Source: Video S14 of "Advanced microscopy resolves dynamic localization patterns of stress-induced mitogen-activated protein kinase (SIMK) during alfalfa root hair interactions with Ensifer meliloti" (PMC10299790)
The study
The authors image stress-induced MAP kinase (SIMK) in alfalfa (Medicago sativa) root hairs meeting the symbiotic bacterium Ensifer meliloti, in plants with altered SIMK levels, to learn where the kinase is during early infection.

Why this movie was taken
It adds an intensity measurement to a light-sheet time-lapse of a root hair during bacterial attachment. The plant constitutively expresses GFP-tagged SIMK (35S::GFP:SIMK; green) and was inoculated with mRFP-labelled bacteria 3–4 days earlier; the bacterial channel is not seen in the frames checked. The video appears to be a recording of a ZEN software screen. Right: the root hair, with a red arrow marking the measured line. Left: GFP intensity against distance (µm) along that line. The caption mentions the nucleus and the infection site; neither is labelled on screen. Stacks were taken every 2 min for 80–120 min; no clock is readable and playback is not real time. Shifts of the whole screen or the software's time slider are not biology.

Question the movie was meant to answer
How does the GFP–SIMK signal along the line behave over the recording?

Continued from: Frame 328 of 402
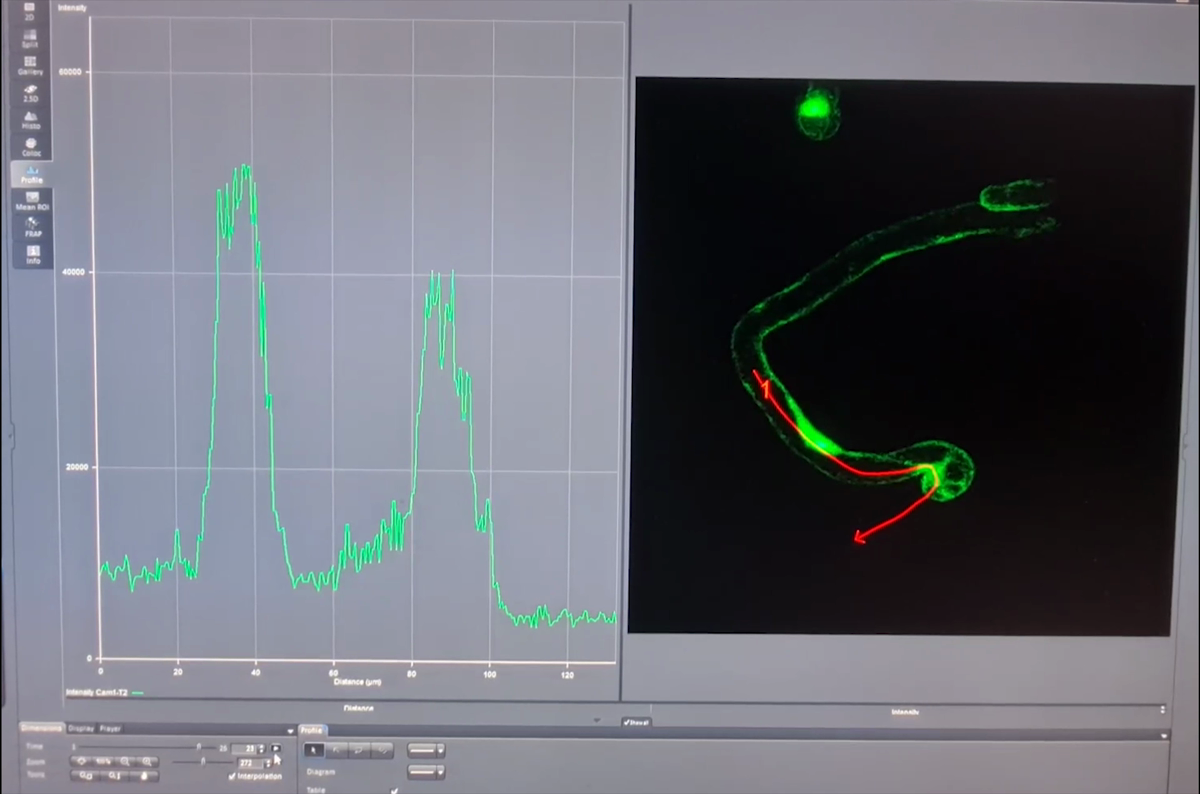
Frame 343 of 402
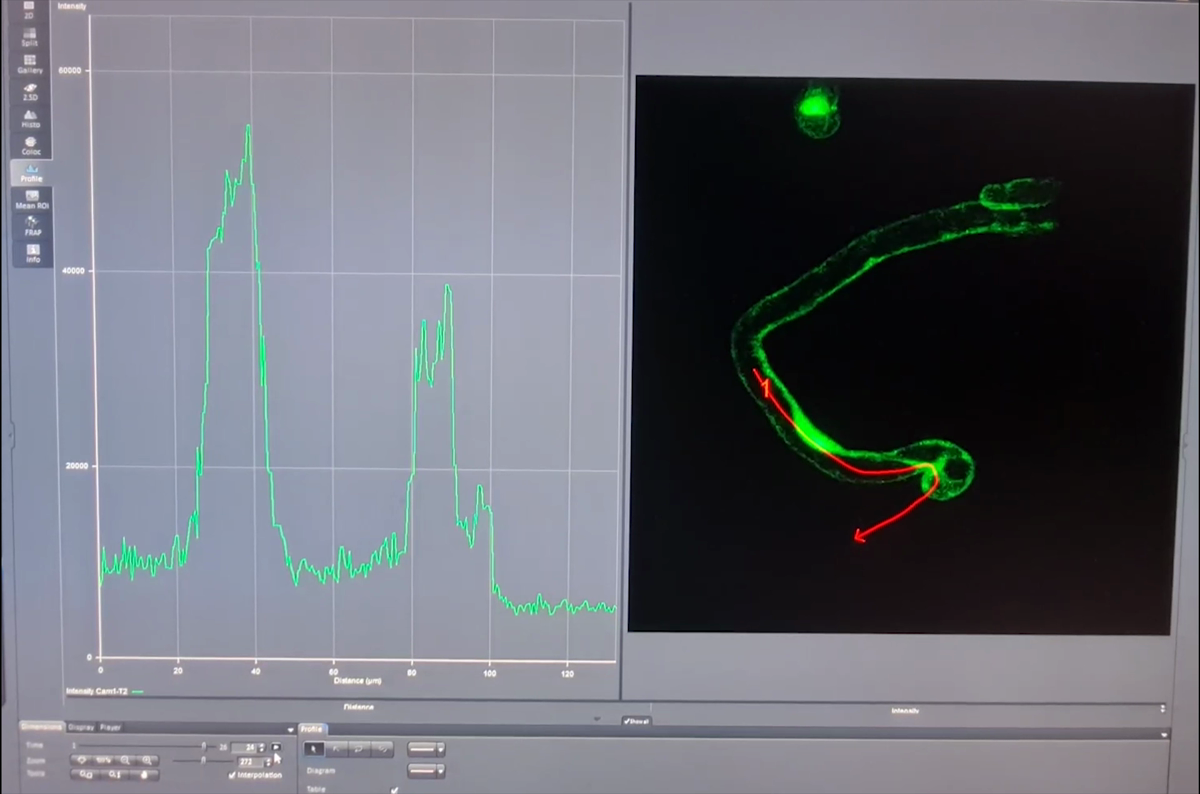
The probable nucleus shifts baseward again after a long pause, while cytoplasm in the hook draws off the side nearest the cell edge. One new profile appears early and is then held, so this is probably about 2 minutes. Both flanks of the body move toward the base, the leading one by about 2–3 µm and the trailing one by 1–2 µm, so it moves largely as a unit. Intermittent actin-based positioning would fit, but one step could also be a small rotation or reshaping. Its GFP–SIMK maximum reaches about 55,000 only in a spike near 39 µm, within earlier extremes, so import is not shown.

In the hook, the shoulder at 94–95 µm collapses to a gap near 12,000 beside a sharply outlined, probably vacuolar, space. The patch keeps peaks of about 35,000 and 39,000, while the neck ramp falls to about 8,000–12,000. The edge layer, near 18,000, again shows no lasting membrane gain. Cytoplasm along the inner wall thickens on both sides of the nucleus, perhaps as streaming strands merge.

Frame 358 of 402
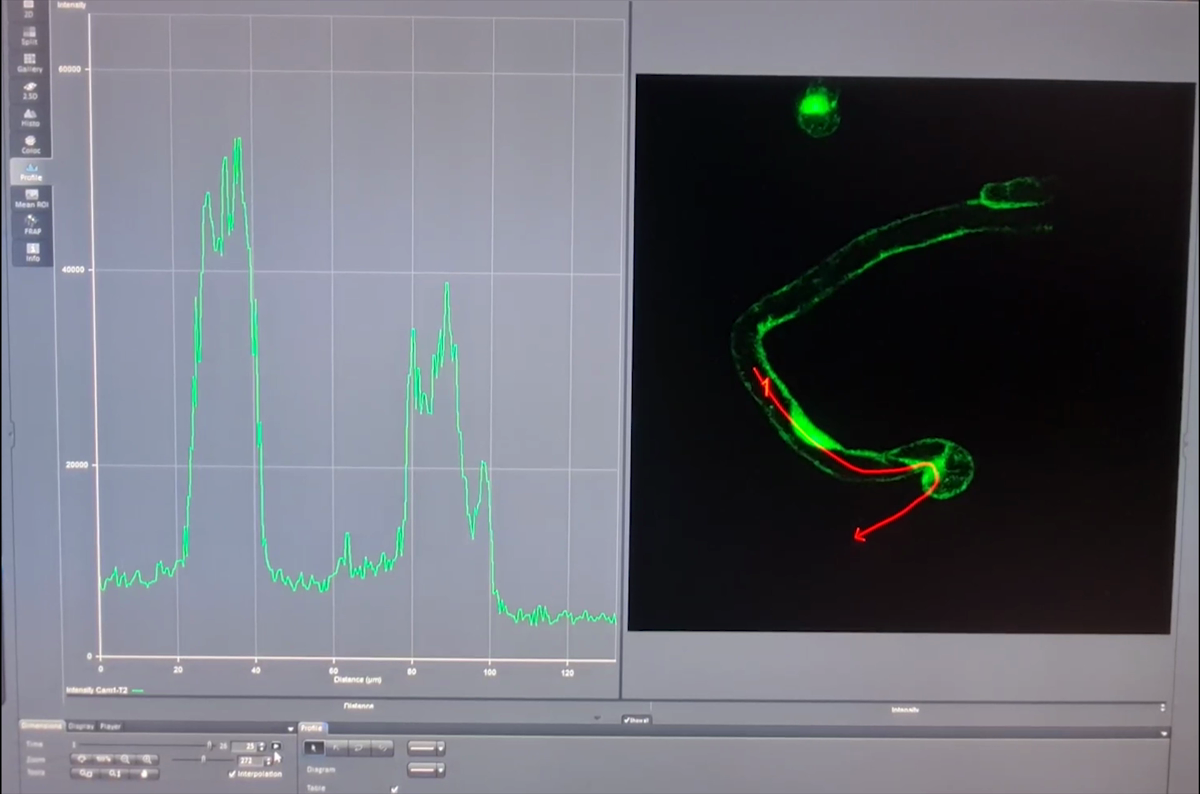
The probable nucleus takes a second consecutive step toward the hair base, while strands rebuild across the hook. Only one new profile appears, early on, and is then held, so this is probably about 2 minutes. Both flanks of the body shift roughly 2–3 µm baseward with little change in spacing. This repeat makes real translocation, perhaps along actin, more likely than the one-off rotation I allowed before. Its main spikes now lie around 28–36 µm, about 10 µm or more baseward of the starting peak, yet its maximum, near 53,500, gives no sign of SIMK import.

In the hook, the large round vacuolar space gives way to smaller compartments divided by radiating strands. The main GFP–SIMK peak holds near 38,500 at 89 µm but broadens toward the cell edge, while the edge layer, near 20,000, stays within its earlier range. The shank and outside signals fall together by about 1,000–1,500, so that dimming is probably not biological. Beyond the bend, the cytoplasmic lining thins as streaming continues.

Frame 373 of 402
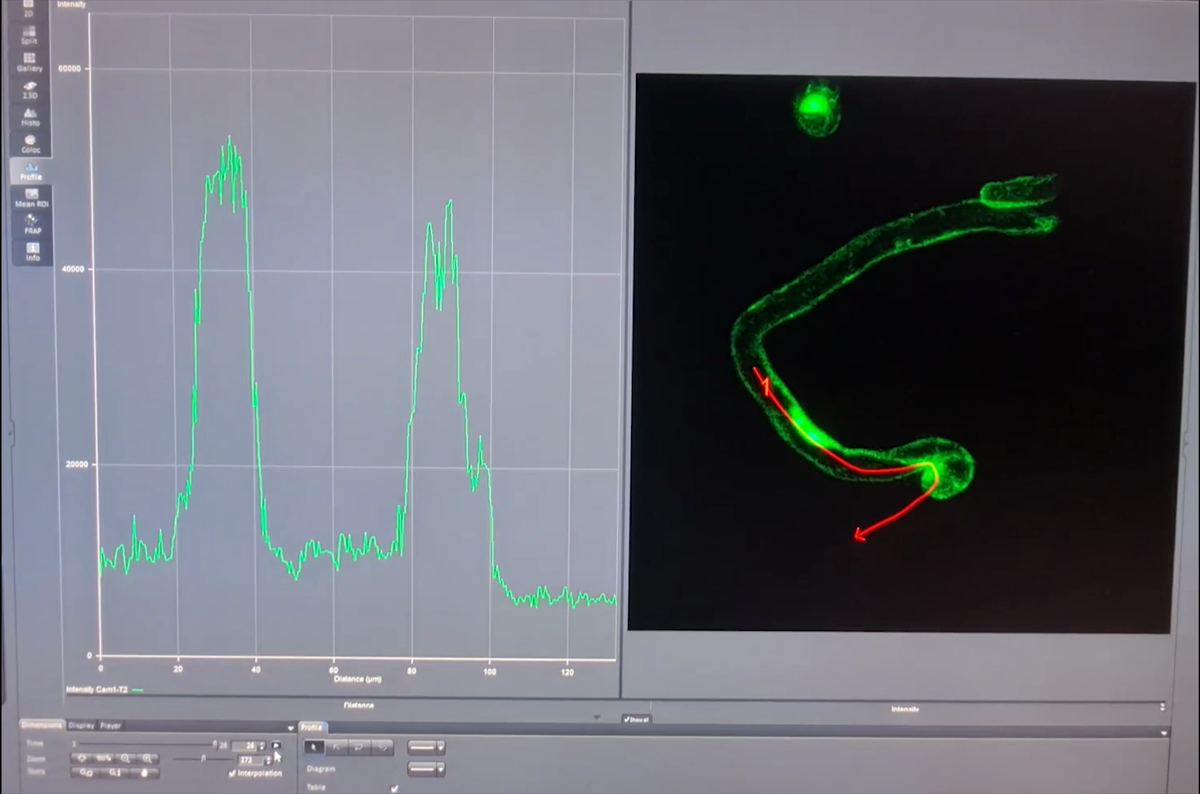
The hook patch makes its clearest gain in GFP–SIMK signal yet, while the probable nucleus halts again after two steps toward the hair base. One new profile appears early and is then held, so this is probably about 2 minutes. The hook rises from about 38,500 to twin peaks near 45,000 and 47,000 at 85 and 90 µm, above its earlier high of about 42,000. The gap toward the cell edge fills to about 17,000, and the edge layer reaches about 23,000, within its usual range.

Signal outside the cell also rises by about 2,000, and the shank lining and neighbouring hair look brighter, so part of this is probably a change in imaging or optical plane. The nuclear peak stays near 53,500, however, which makes uniform brightening an incomplete explanation. Denser cytoplasm packed around smaller, dimmer vacuolar spaces would account for the rest; real SIMK recruitment to the infection site is possible, but one profile cannot show it.

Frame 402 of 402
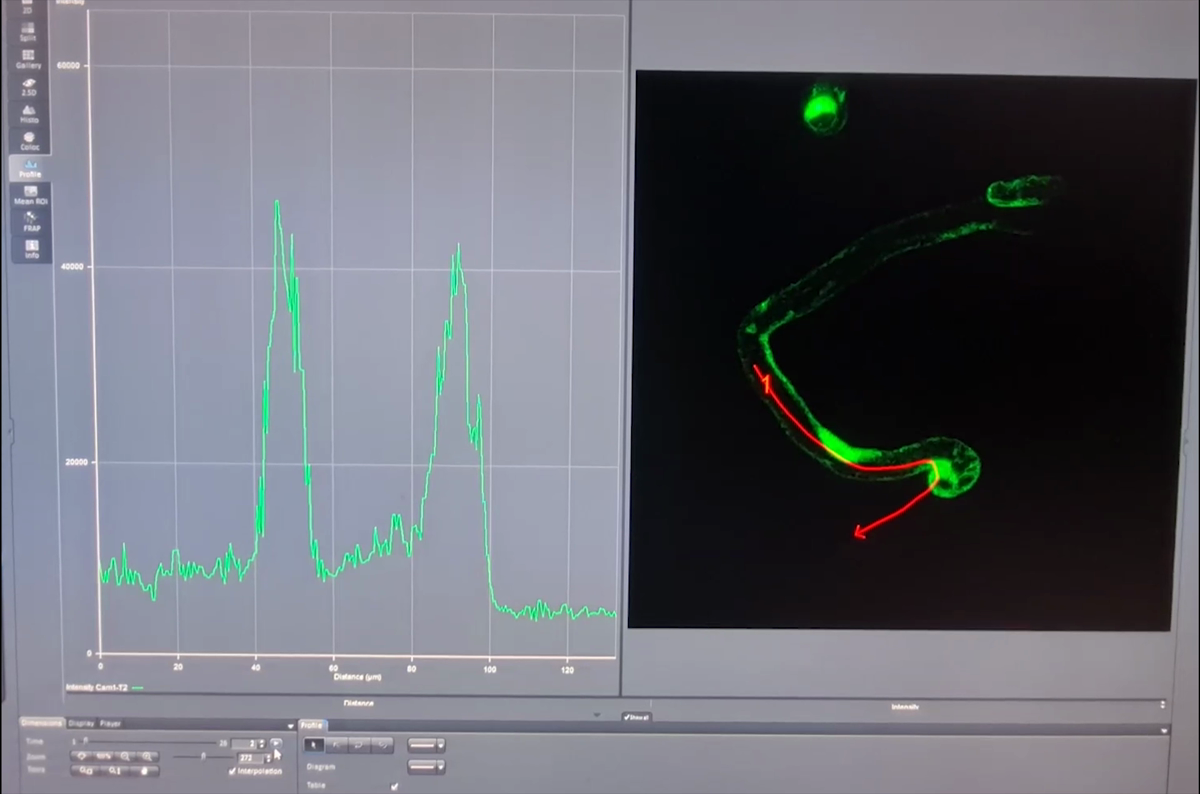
The hair has not suddenly reversed: playback has looped to the start of the series, so the nucleus-like body's jump back toward the tip is not biological. The time control returns to its beginning, and the final curve repeats the opening one, with peaks near 47,000 at 46 µm and 42,000 at 92 µm. A stack before it appears too, with the body 1–3 µm nearer the tip, so its baseward movement was already under way.

The loop sets start beside finish. The probable nucleus moved about 15 µm baseward, its leading flank by some 18 µm and its trailing flank by 12 µm, while the hook's GFP–SIMK patch stayed near 85–92 µm. Both pools end about 5,000–6,000 higher. The hook's gain rests on one profile, with signal outside the cell up by about 1,500. The body's gain is steadier: its stretch of the line averaged nearly a fifth more through the last eight stacks, with only one clear dip, while shank signal stayed flat. A companion whole-stack recording of this hair shows no such brightening and a body that stays about 23 µm long, so the line probably crosses more of the nucleus rather than reporting SIMK import. The movie thus shows one migrating and one anchored SIMK-rich region, with no demonstrated transfer; kinase activity remains untested.

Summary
A root hair responding to rhizobia reorganises the thin, streaming cytoplasm around its vacuole. GFP–SIMK marks two dense pools in this already hooked hair: a spindle-shaped body, very probably the nucleus, and a patch in the hook, probably the infection site. A companion recording of the same hair (Video S12) shows a dark, nucleolus-like spot inside the body, and bacteria clustered outside the hook, including in its pocket beside the patch. The series holds 26 stacks at 2 minutes each, about 50 minutes before playback loops.

In the first 16 minutes, the probable nucleus moves baseward along the inner wall, its flanks on the line shifting from about 41 and 54 µm to 29 and 46 µm (frames 1–118). It then stays nearly parked until about 42 minutes, before taking two more baseward steps (frames 329–358). The hook patch stays near 85–92 µm while strands and vacuolar spaces rearrange around it. Its signal dips early, fluctuates, and is highest in the last profile before the loop. Streaming tracks beyond the bend repeatedly form and disperse.

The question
GFP–SIMK keeps two peaks along the line throughout. One migrates with the probable nucleus and the other stays anchored in the hook (frames 1, 118, 227 and 313). Their heights range over about 40,000–56,000 and 33,000–47,000, with no sign of transfer between them. A third, narrow peak at the cell edge comes and goes.

The movie answers the question clearly for position, but only partly for amount. The nuclear stretch of the line averages nearly a fifth brighter from frame 254 to the loop, apart from a dip at frame 313, while shank signal stays flat. In the whole-stack companion, however, the body neither brightens nor lastingly lengthens, so the line probably comes to cross more of it. The late hook gain (frame 373) coincides with brighter background; in the companion, the hook also brightens in that stack, but less than at the start, and fades in the next. Frame 402 is playback looping, not reversal. Without an uninoculated hair or free GFP, the movie cannot link the pattern to infection or to kinase activity.

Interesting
First, the probable nucleus leaves the hook region in bouts while the patch stays. In Medicago, infection threads follow the path of the migrating nucleus (PMC6599036), so this could be an early stage of that, although no thread is seen. The companion weakens the idea: the nucleus reaches about 24 µm from its start near 54 minutes, then returns about half-way by 80 minutes. Wandering or repeated probing fits as well. I am confident of the movement and unsure of its meaning. Longer imaging with a nuclear marker and bacteria, plus actin or microtubule inhibitors, would test it.

Second, the cell-edge peak rises and falls between about 15,000 and 26,500 from one stack to the next. Passing cytoplasm is most likely, but brief SIMK recruitment to the membrane is possible. Imaging GFP–SIMK with a membrane dye and a free cytosolic fluorophore, as a ratio, would separate them.

Third, long inner-wall cytoplasmic tracks form and break while the nucleus stays parked, so bulk streaming and nuclear positioning may be controlled separately. My confidence is moderate, from one hair. An actin marker and automated nuclear tracking across many hairs, with and without bacteria, would test it.

